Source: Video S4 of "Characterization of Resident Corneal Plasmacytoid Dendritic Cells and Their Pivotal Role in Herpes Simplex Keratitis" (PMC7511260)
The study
The authors use mice to examine pDCs, a type of immune cell, in the cornea under normal conditions, after sterile injury and during herpes simplex virus 1 infection.

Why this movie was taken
It is one of a set of time-lapse movies of pDCs under different corneal conditions (naïve, thermal cautery, sutures, virus). Here the cornea of a DPE-GFP × RAG1-/- mouse is imaged 3 days after thermal cautery (five light burns on the central 50% of the cornea, a model of acute sterile inflammation). Green: GFP, expressed selectively by pDCs in this strain. Blue: collagen, used to delineate the stroma. The text describes this imaging as intravital multi-photon microscopy. It opens with a title card, followed by a single 3D view rendered as a maximum-intensity projection. By the general methods, stacks with 3 µm z spacing, at least 130 µm deep, were taken every 60 s for at least 30 min. Scale bar 100 µm; the printed clock reads 0:33:47 at the end. The meaning of the colour bar under "Time" is not stated.

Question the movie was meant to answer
Do GFP+ cells in the cornea move 3 days after thermal cautery, and if so how far and how fast?

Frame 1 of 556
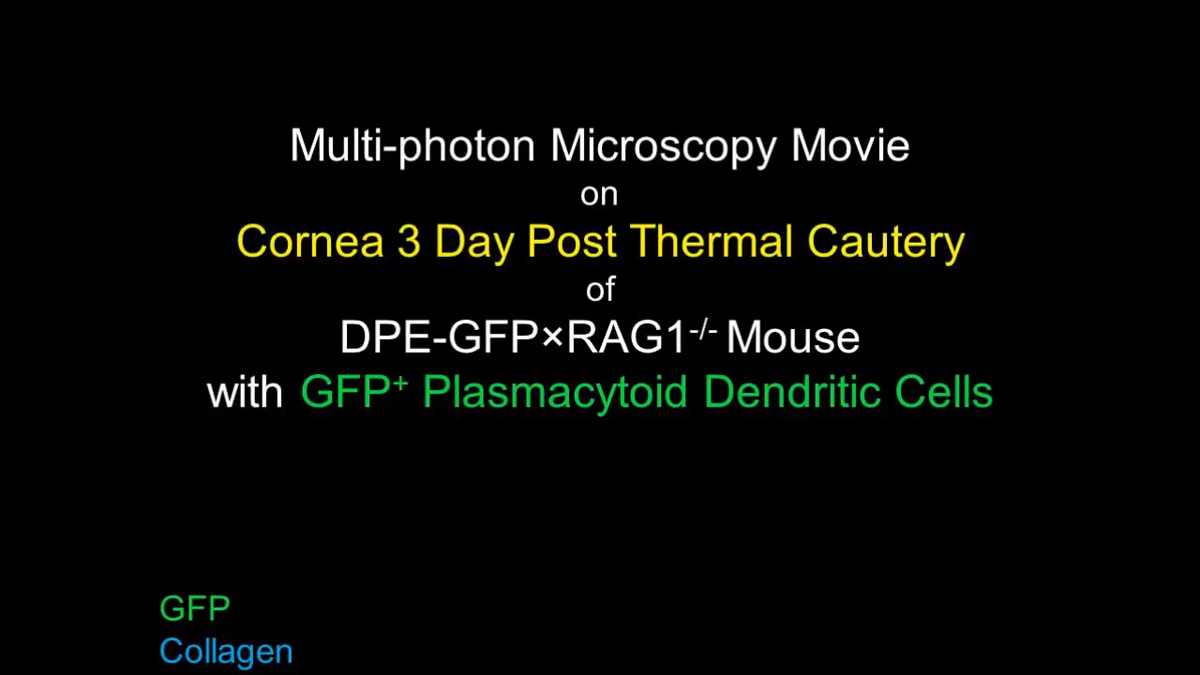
The system is the living mouse cornea, a clear, normally avascular tissue in which an epithelium covers a stroma of collagen lamellae and keratocytes. Immune cells also live there, among them plasmacytoid dendritic cells (pDCs), known from other work as sensors of nucleic acids through TLR7 and TLR9 and as strong producers of type I interferon. Three days before imaging, five light burns killed cells in the central cornea without introducing a pathogen. In such sterile injury, dying cells release danger signals, and cytokines and chemokines typically draw leukocytes in from limbal vessels. At day 3 that inflammation is probably still active.

GFP marks the pDCs selectively in this strain. The RAG1 loss also removes mature T and B cells, so any behaviour seen here occurs without adaptive lymphocytes. Collagen, probably detected by its second-harmonic signal, outlines the stroma the pDCs must move along or through. The experiment asks whether the pDCs stay in place, perhaps probing with processes, or crawl, and how far and how fast over about half an hour.

The opening frame is a title card naming the injury, the mouse and the two signals. No tissue is visible yet, so the pDCs' number, shape and motility remain unknown.

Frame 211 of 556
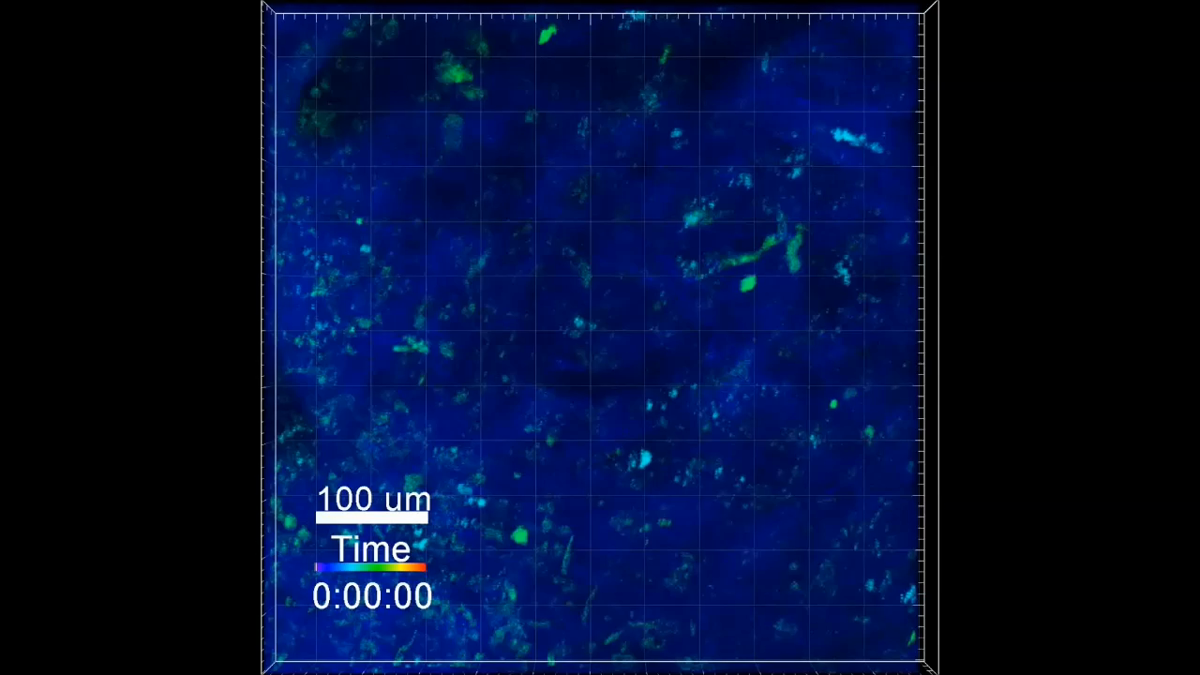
Three days after the burns, GFP+ pDCs are present in the injured cornea, scattered through or over the collagen-rich stroma rather than packed into one cluster. The clock reads zero, so this is the starting state and shows no movement yet.

The clearest pDCs are compact bodies roughly 10-20 µm across. A few GFP+ profiles are drawn out to about 40-50 µm, which could be cells extended between collagen lamellae, cells with long processes, or neighbours overlapping in the projection. Elongation alone does not prove crawling, and round cells may be resting or between steps.

Many fainter, granular patches carry signal in both channels, so not all are safely pDCs; some are probably autofluorescent debris or phagocytes that have taken up dead-cell material. Collagen signal is diffuse and uneven, with darker areas that could reflect burn damage, swelling or corneal curvature. Whether these pDCs were recruited or already resident cannot be told from here.

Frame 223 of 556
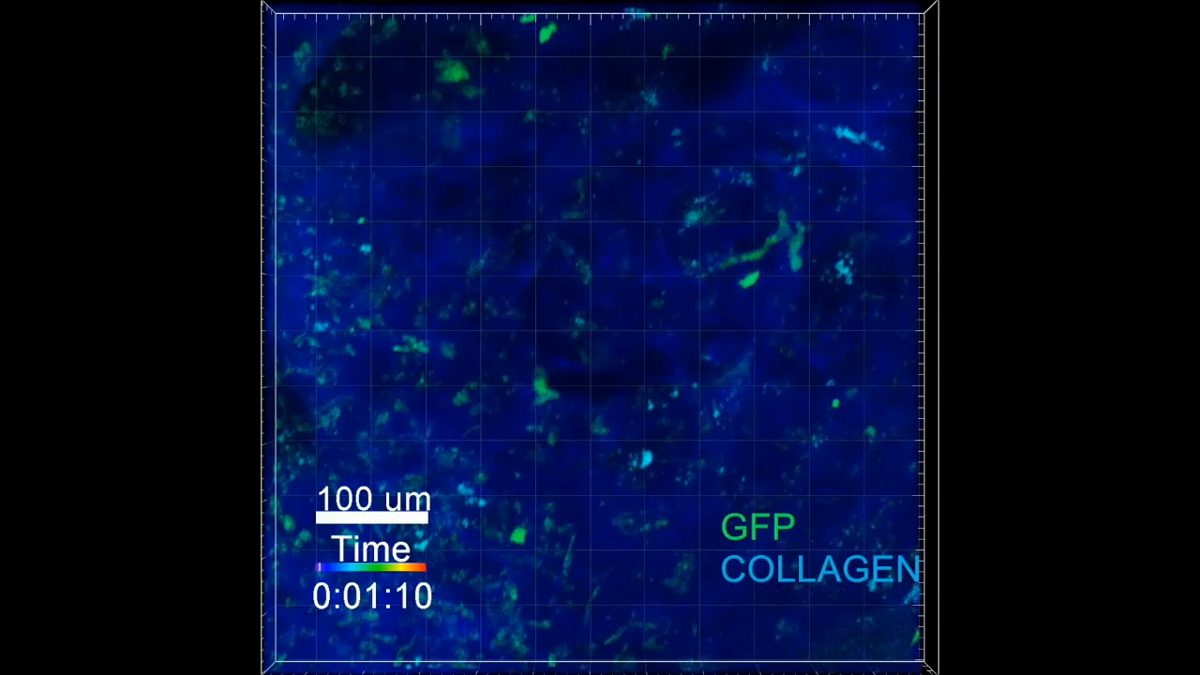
Within the first 70 s, a few GFP+ cells are changing while most pDCs and the granular patches hold position, so the tissue itself is not sliding sideways. The compact pDC beside the long profiles goes from blocky to a slanted, tapered shape, with its centre shifting only a few micrometres. Its actin cortex is probably remodelling, as in probing or the start of a step, but this is not yet clear crawling.

Left of centre, a GFP+ cell about 20-25 µm across appears by 35 s where almost nothing was visible, then brightens; another appears at the upper edge of the field. No neighbour crosses to the first site, so that cell may have climbed into the imaged depth or arrived quickly between stacks. Several faint patches dim meanwhile, so a small focal shift could also contribute. The long profiles stay anchored. The clock advances 35 s per step here, rather than the general 60 s.

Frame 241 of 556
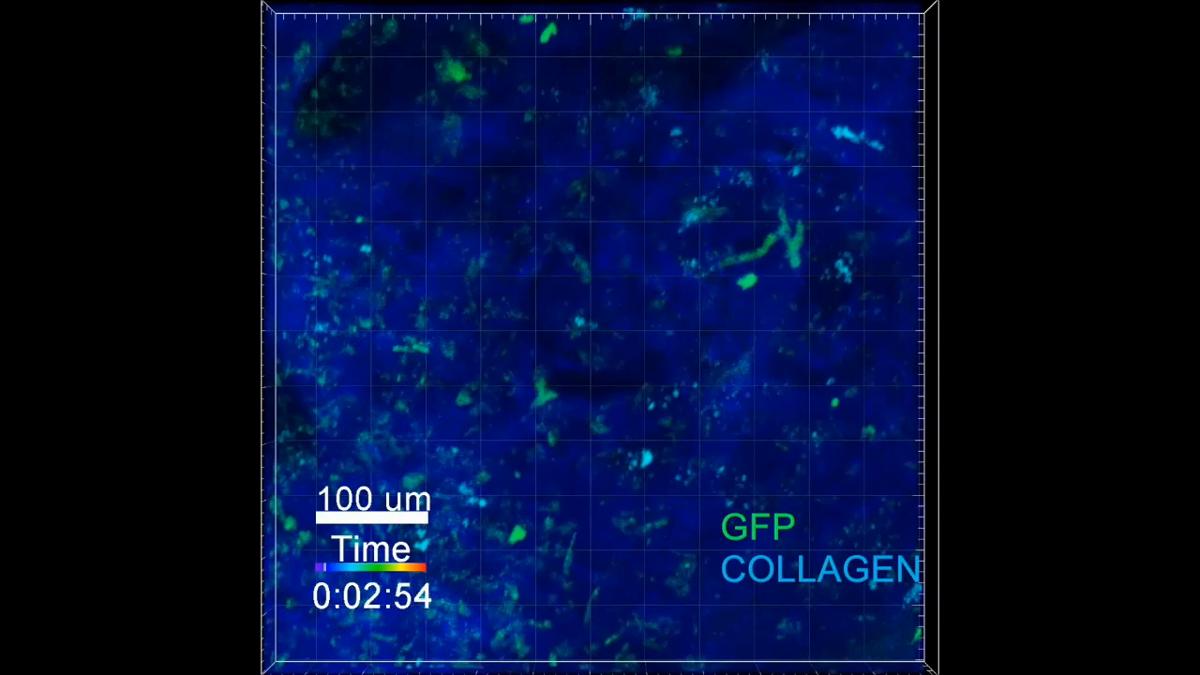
Over these 104 s the pDCs keep changing shape without clearly travelling. The compact cell beside the long profiles draws its taper back in and becomes shorter and blockier, while its centre shifts only about 2-3 µm. Its slanted form was therefore not the start of a sustained step; its actomyosin cortex is probably extending and retracting in place. A compact pDC low in the field goes the other way, from blocky to slightly slanted, also without leaving its spot.

The long GFP+ profiles stay anchored, but the gap between their two upright parts narrows into a Y-shaped outline. This could be a process bending toward its neighbour or two cells touching, though overlap in projection would look the same.

The cell left of centre that seemed to arrive earlier fades by 1:45, then returns at the same site with a three-pointed outline. That weakens the idea of a migrating arrival and favours small depth shifts, which probably also explain the granular patches that brighten around it.

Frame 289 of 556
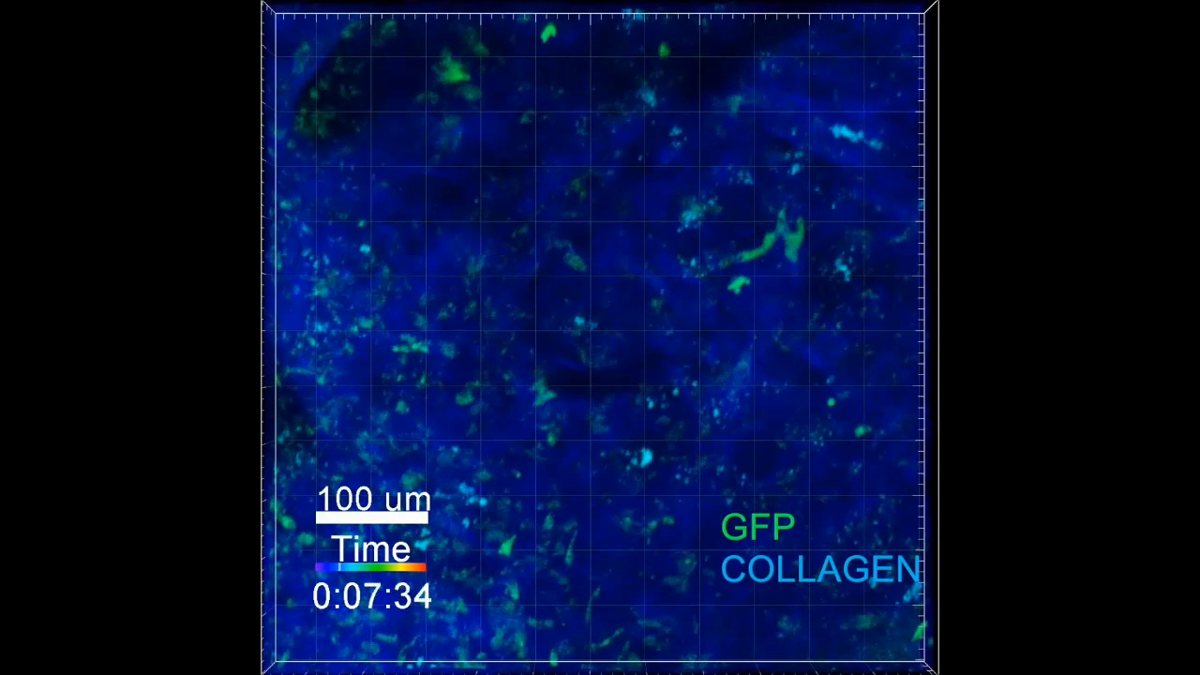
Two pDCs that had been reshaping on the spot now crawl slowly, while others stay in place. Over 4 min 40 s, the compact cell beside the long profiles edges about 9 µm away from the upright branches, roughly 2 µm/min, and ends with a lobed outline. The pDC low in the field shifts about 15 µm, roughly 3 µm/min on average; it sets off at about 3:30, moves fastest between 4:04 and 5:14 (near 6-7 µm/min) and slows after 6:00. Nearby granular patches stay put, so tissue drift is an unlikely cause. Actin-driven protrusion and rear contraction are probably producing slow, uneven crawling, perhaps a local search.

The long GFP+ profiles keep their position, but the horizontal limb thickens and the upright pair opens into a forked, cup-like outline. That fits anchored cells remodelling their processes, though overlapping cells remain possible. The three-pointed cell left of centre varies in brightness without travelling, so its flicker still says little about migration.

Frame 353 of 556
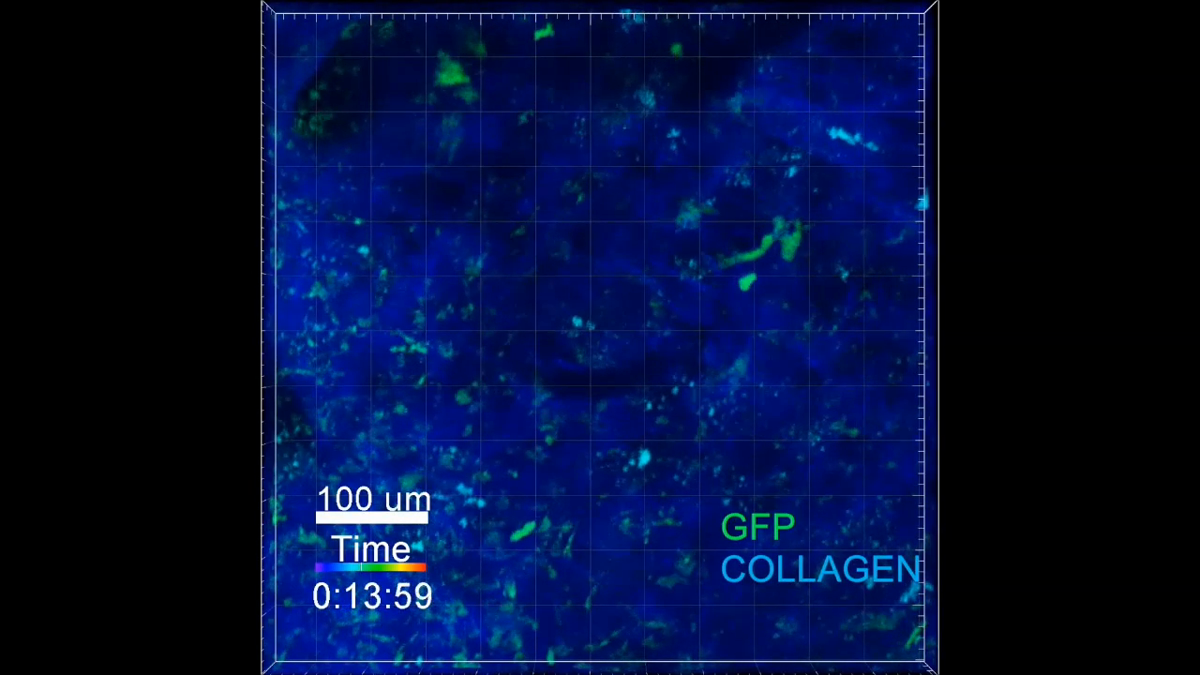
Both mobile pDCs turn back on themselves in this interval, which looks more like local searching than sustained migration. The compact cell beside the long profiles drifts about 5 µm farther away until 9:19, then reverses and moves about 13-15 µm toward the upright branches by 13:23 (roughly 4 µm/min), rounding up and then tapering. The pDC low in the field reverses at about 8:10. It runs back for about 26 µm by 12:13, at about 6 µm/min, past where it had set off. It then holds still for about a minute, stretched along its path to about 25 µm, and by 13:59 has shifted a few micrometres the other way again. Actin-driven extension and rear contraction probably alternate with rest as the cells reset polarity, but no chemokine cue is visible.

The long GFP+ profiles remain anchored while the upright pair shortens and its fork narrows. The pDC at the upper edge swings from upright to crosswise with little displacement. The three-pointed cell fades out without visibly travelling; several small patches also dim, so a depth shift probably contributes.

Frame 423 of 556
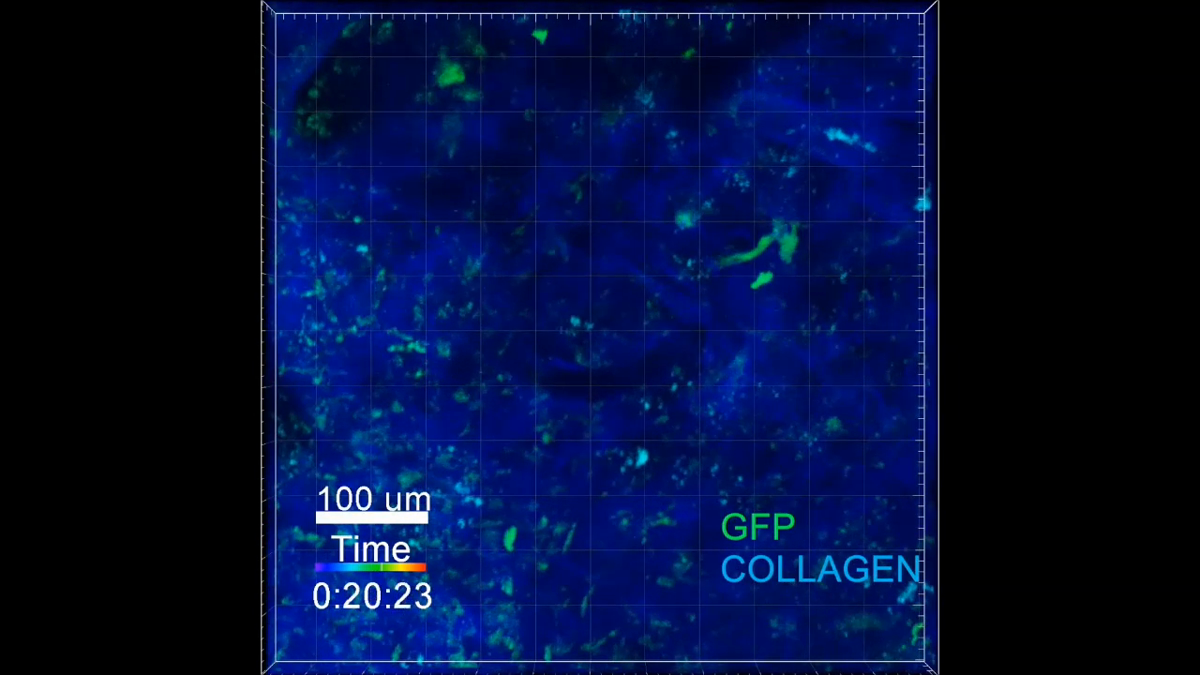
The two mobile pDCs keep crawling, each with its own rhythm, which supports independent stop-and-go searching over shared drift. The compact cell beside the long profiles rounds up and edges about 5 µm away from them by 15:08, then turns and slides about 15 µm beneath the upright branches by 20:23, roughly 3 µm/min. It broadens, stretches crosswise into a curved body and ends slanted with two lobes. Rounding before the turn suggests that it drops one front and builds another, probably by actin protrusion with rear contraction.

The pDC low in the field retraces its last run, covering about 15 µm by 17:28 and mostly before 15:45 at around 6-7 µm/min. Going back over the same line suggests a track in the stroma that it can follow both ways, though no such track is visible. It then stays put for about three minutes while elongating at a new angle.

The long profiles remain anchored, with only slight changes in the fork. The pDC at the upper edge reshapes almost in place. A smaller GFP+ cell nearby shifts about 11 µm while dimming, perhaps also changing depth.

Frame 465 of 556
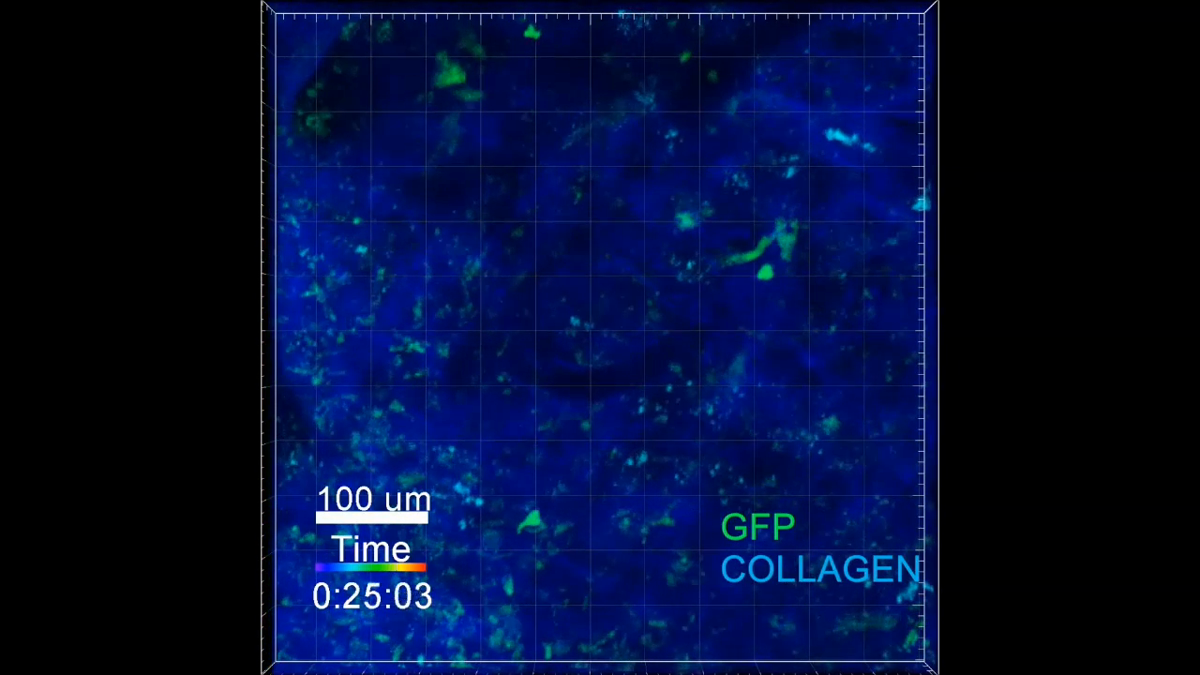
The two mobile pDCs now behave differently, again pointing to each cell setting its own course. The pDC low in the field turns round again and crawls without a long pause for about 26 µm over 4 min 40 s (5-6 µm/min, near 9 µm/min around 23:00-24:00), going back along the line of its earlier outward run. It changes from a slim upright body to a broad wedge with a thin tail. Its elongation in place just before this run may have been polarisation, and the broad shape would fit a spreading, actin-rich front.

The compact cell beneath the upright branches shifts about 8 µm closer to them by 22:08. It then loses its two lobes, rounds up and lingers, as it did before its last turn. It could be pausing or touching the branches, though projection cannot prove contact.

A small, dim GFP+ cell enters the upper part of the field from the edge by about 21:00 and moves inward about 40 µm by 25:03, near 10 µm/min, brightening from 24:28. It is the fastest cell so far, if the faint early outline is the same cell. The pDC at the upper edge creeps about 7 µm, while the long profiles remain anchored. A bright two-channel patch in mid-field fades sharply after 24:28 without travelling, probably through a depth shift.

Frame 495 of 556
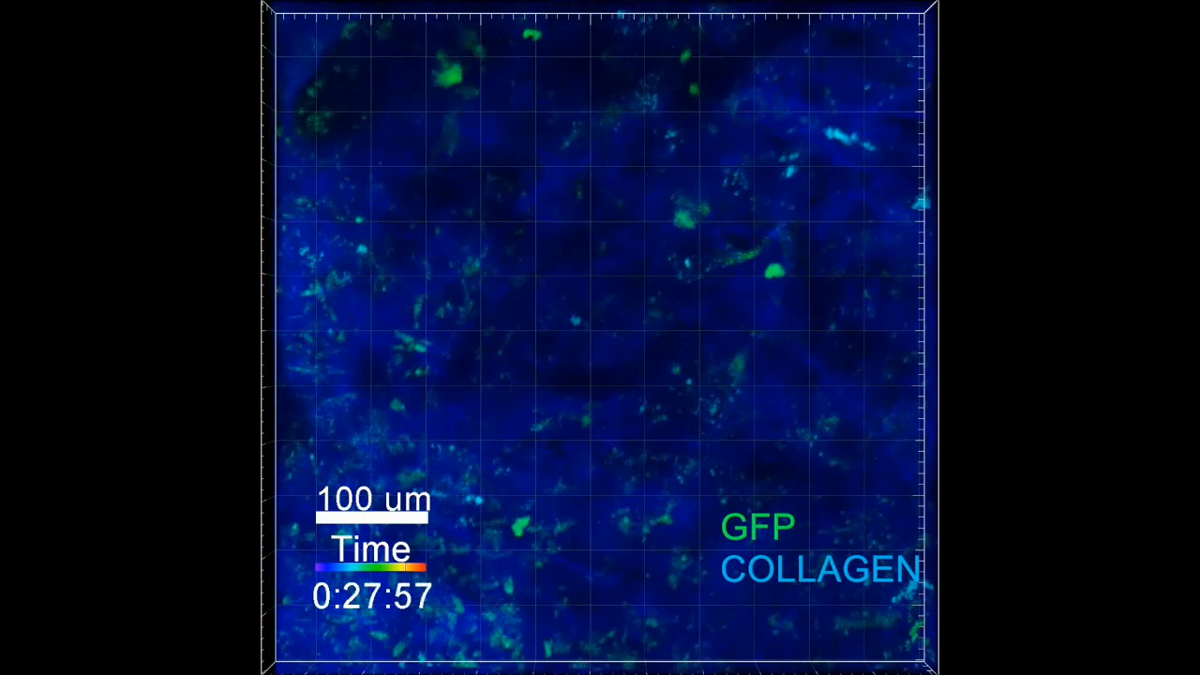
The compact pDC by the upright branches ends its pause and sets off sideways. It holds still and rounded until about 26:13, then becomes broader and lobed as it moves roughly 6-7 µm, at nearly 4 µm/min. Rounding followed by lobing again suggests that it builds a new front before moving.

The pDC low in the field first narrows from a wedge to a slim, slanted body with little travel. At about 26:13 it reverses once more and runs back about 13-14 µm by 27:57, at 7-8 µm/min, so it is shuttling along one line rather than exploring new ground. The small GFP+ cell in the upper part of the field crawls about 20 µm (around 7 µm/min) and brightens, so motility is not limited to the two cells followed so far.

By 27:57 the upright branches have almost vanished and the horizontal limb is faint, after a similar dip and recovery around 25:38; this is probably a depth shift rather than withdrawal. The compact pDC stays bright, so it probably lies at another depth, making the contact suggested earlier less likely.

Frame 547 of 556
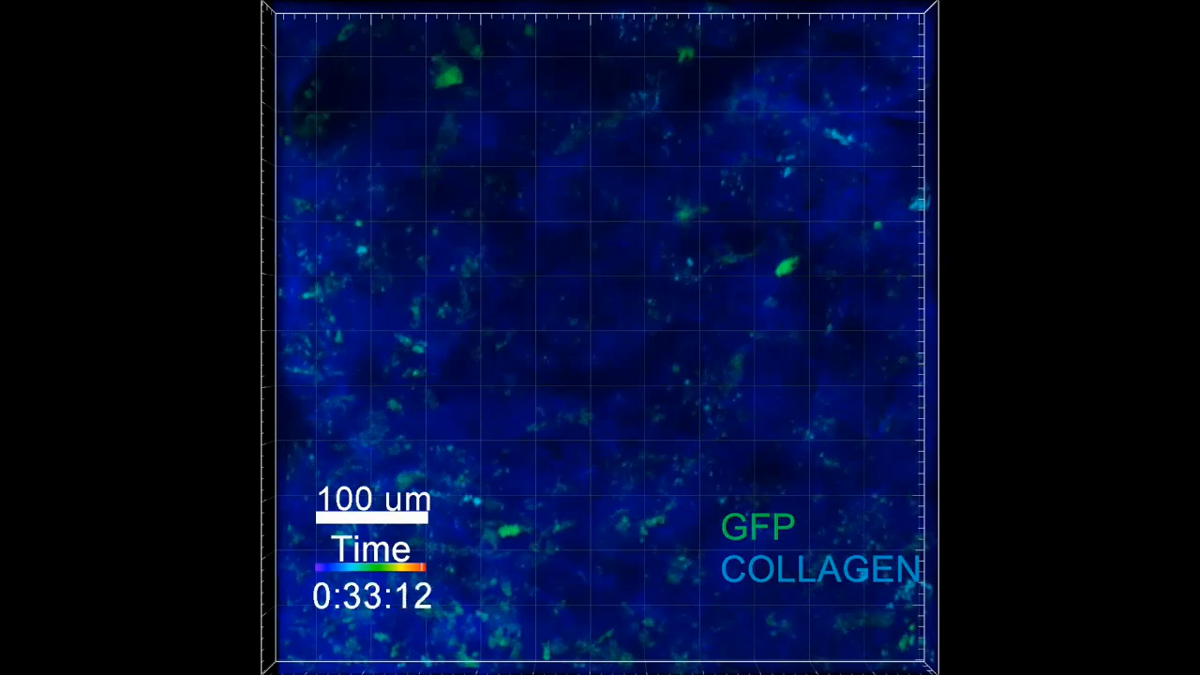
The pDCs keep crawling to the end, at different speeds. The compact pDC holds the heading it took after its last pause and creeps about 10 µm at just under 2 µm/min. It splits briefly into two lobes at 29:42, then consolidates and ends slanted and tapered, perhaps as one of two competing fronts wins. The pDC low in the field covers a similar distance, mostly before 31:27, then slows and lies crosswise.

The fastest mover is the small GFP+ cell near the top of the field. After resting until 29:42 it runs about 22 µm by 32:02, around 9 µm/min, stretching before its largest step. The two cells lie about 11 µm apart by 32:02, still separate, and by 33:12 they merge into one forked outline. They may be touching, but could simply overlap in projection.

The horizontal limb dims at 29:07, partly returns at 29:42 and is almost gone by 30:17, together with a neighbouring GFP+ patch, while the upright branches stay faint. This strengthens the depth-shift explanation over withdrawal. The upper-edge pDC fades by 29:42, so its fate is unclear.

